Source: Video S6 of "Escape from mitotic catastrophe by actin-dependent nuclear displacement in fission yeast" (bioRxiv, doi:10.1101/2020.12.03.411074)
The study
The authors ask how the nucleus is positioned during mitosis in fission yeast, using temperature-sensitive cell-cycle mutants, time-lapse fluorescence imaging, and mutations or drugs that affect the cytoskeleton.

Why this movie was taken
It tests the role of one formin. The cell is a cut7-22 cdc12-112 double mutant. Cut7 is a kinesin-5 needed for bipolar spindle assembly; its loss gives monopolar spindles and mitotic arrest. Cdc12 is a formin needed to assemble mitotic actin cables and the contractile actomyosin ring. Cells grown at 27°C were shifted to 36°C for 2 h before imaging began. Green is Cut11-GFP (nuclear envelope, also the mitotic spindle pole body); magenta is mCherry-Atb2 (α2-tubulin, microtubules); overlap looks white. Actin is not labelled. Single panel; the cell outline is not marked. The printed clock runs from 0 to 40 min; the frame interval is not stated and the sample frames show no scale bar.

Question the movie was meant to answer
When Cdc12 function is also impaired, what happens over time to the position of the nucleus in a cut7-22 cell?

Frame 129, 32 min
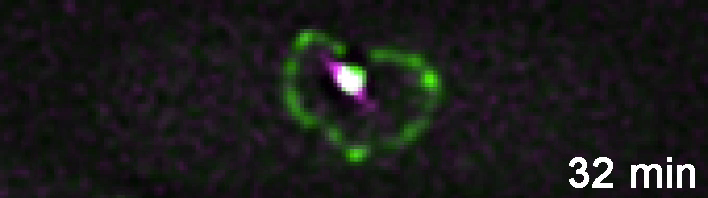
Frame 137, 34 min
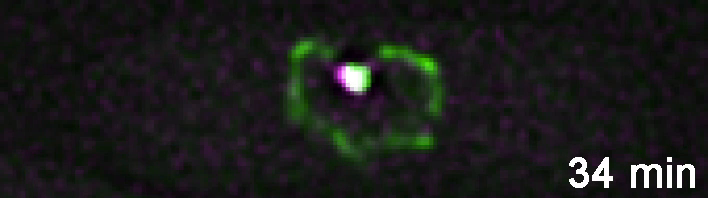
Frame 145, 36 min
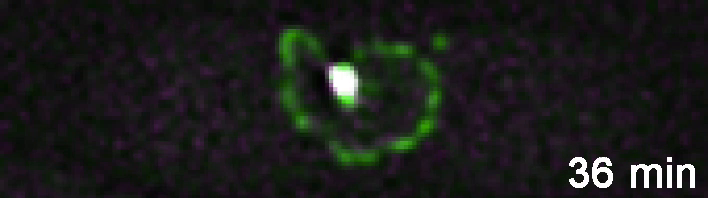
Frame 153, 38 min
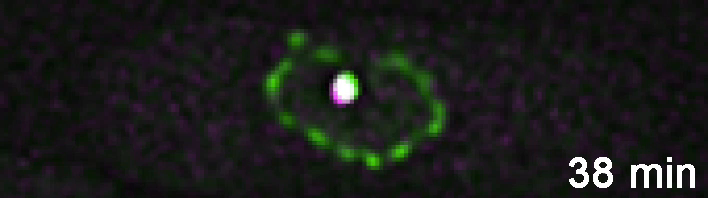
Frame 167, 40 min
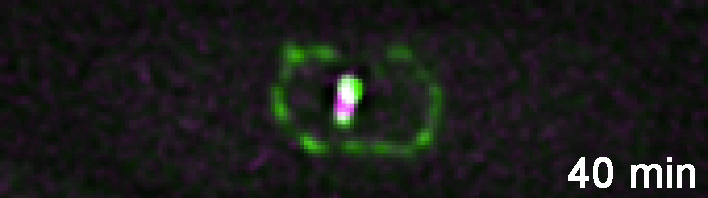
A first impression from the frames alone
A possible short, late bipolar spindle, perhaps tumbling rather than newly formed at 40 min. Seen: at 36 min tubulin is a compact oval with Cut11 at both ends. At 38 min it is round. At 40 min it is a thick bar with a large Cut11 patch at one end and a smaller one at the other, with tubulin dominating between them. No earlier tubulin arm had a Cut11 cap at its tip. Known: a minority of cut7-22 cells can form short spindles. Inference: a very short spindle may already exist at 36 min, look round at 38 min because it points along the optical axis, and lie flat at 40 min. This would be late pole separation after about 35 min of monopolarity, through residual Cut7 or other motors. A bundle ending under an envelope or pore cluster would look the same, and the record stops here.

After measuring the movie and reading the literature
A late, very short two-pole spindle, probably
An arrested yeast cell that had looked one-poled probably starts to separate its two spindle poles at the last time point, as a different cell in the same paper's supplementary figure shows much more clearly.

What cannot be tested comes first. There is no core pole marker, no depth information and no image after 40 min, so this cell alone cannot prove that it has two separated poles. The claim rests on one acquisition of one cell; the file repeats each image about eight times.

Fission yeast poles sit in the nuclear envelope and are pushed apart by the kinesin-5 motor Cut7. Without it they usually stay together and send out microtubules on one side. This cell shows that pattern up to 38 min. At 40 min a tubulin bar carries Cut11 at both ends, about 0.75 um apart, with less Cut11 and undiminished tubulin between. Earlier arms of equal brightness leak only about one quarter as much green.

I then searched all 62 distinct acquisitions of three Cut11-GFP cells, 50 of which have a tubulin arm. A tubulin-linked second Cut11 peak with a dip occurs twice: here at 40 min, and in Video S8 at 0 min, where the tip is nearer the envelope rim. The S8 case counts against me: an arm can end at an envelope patch. The weaker second focus also counts against me.

The strongest support came from a figure opened late. In Fig. S1C, a different cut7-22 cell has one-sided arms for 20 min, a compact or oval focus at 24-28 min, a short bar with Cut11 at both ends at 32 min, a longer bar at 36 min and an elongated nucleus at 40 min. There the two-ended bar is a real spindle, because it lengthens. I therefore put a very short bipolar spindle at about 75% and a bundle ending under an envelope patch at about 17%.

The earlier part of the finding is weaker. At 36 min the focus is oval but clipped, and Cut11 clearly exceeds tubulin at one end only. Similar ovals recur in Video S7 without a resolved bar. An end-on spindle at 38 min fits but is not shown.

Seen: the two-ended bar. Inferred: two poles. Untested: what separates them, and whether losing Cdc12 matters.

It is also largely ordinary. The same laboratory reports more than 80% monopolar cut7-22 cells at 36C, with short spindles measured in others, and another group reports about 20% bipolar. The source plots both this cell (Fig. 2D) and the clearer one (Fig. S1C), although the passages I read do not discuss either. What remains new is one example in the double mutant.

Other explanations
1. Monopolar bundle ending under an envelope Cut11 patch or fold, about 17%. For: lobed beaded nucleus, weaker second focus, S8 0-min example (near rim). Against: 1 um inside the projected rim, exactly at the tip, and matching Fig. S1C.
2. Detached pole or Cut11 fragment carried on the bundle, about 6%. Fits the unequal brightness; untested.
3. Bleed-through or display artefact, about 2%. Rejected by the 55-61 green level on earlier bright arms.
4. Within the best reading: separation hidden end-on at 38 min, or fresh between 38 and 40 min. A 2D movie at 2-min spacing cannot tell.

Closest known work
Nearest in images: Fig. S1C of the source itself (late bipolarisation of a cut7-22 cell, plotted, unremarked in the text read).
Nearest paper opened: PMC6325904 (passages): >80% of cut7-22 cells monopolar at 36C, short spindles measured in others. Same allele and temperature; differs by being population data.
PMC12520374 (passages): about 20% of cut7-22 cells form bipolar spindles.
PMC7290485 (passages): very short (<0.5 um) spindles in cut7-delta pkl1-delta alp7 ts cells; Cut7-independent outward forces.
PMC5442317 (passages): short spindles without Cut7 and Pkl1.
PMC8125374 (passages): mono/bipolar scoring in cut7-22 derivatives.
PMC2953530 (passages): lobed Cut11 nuclei in spindle-less arrested cells.
PMC7814194 (passages): published source.
Left as new: only one example in the cut7-22 cdc12-112 double mutant.

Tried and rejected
Measurements against my reading: S8 0-min tip cap near the rim; S7 ovals as long as the 36-min one; second focus about 3-fold weaker; no capped arm in S7 or S8 away from the rim.
Rejected: bleed-through; repeated frames as replicates; the 36-min oval as specific evidence.
Not usable: loss of main-pole brightness, because the pole is clipped and fitted amplitudes vary widely. Fitted separations above 0.6 um elsewhere (S6 6 and 10 min; four S8 times) were not tubulin-linked second peaks; probably rim Cut11.
Corrections to my first report: S8 gives 20 distinct acquisitions, not 21, so the pool is 62, and Fig. S1C had not been opened.

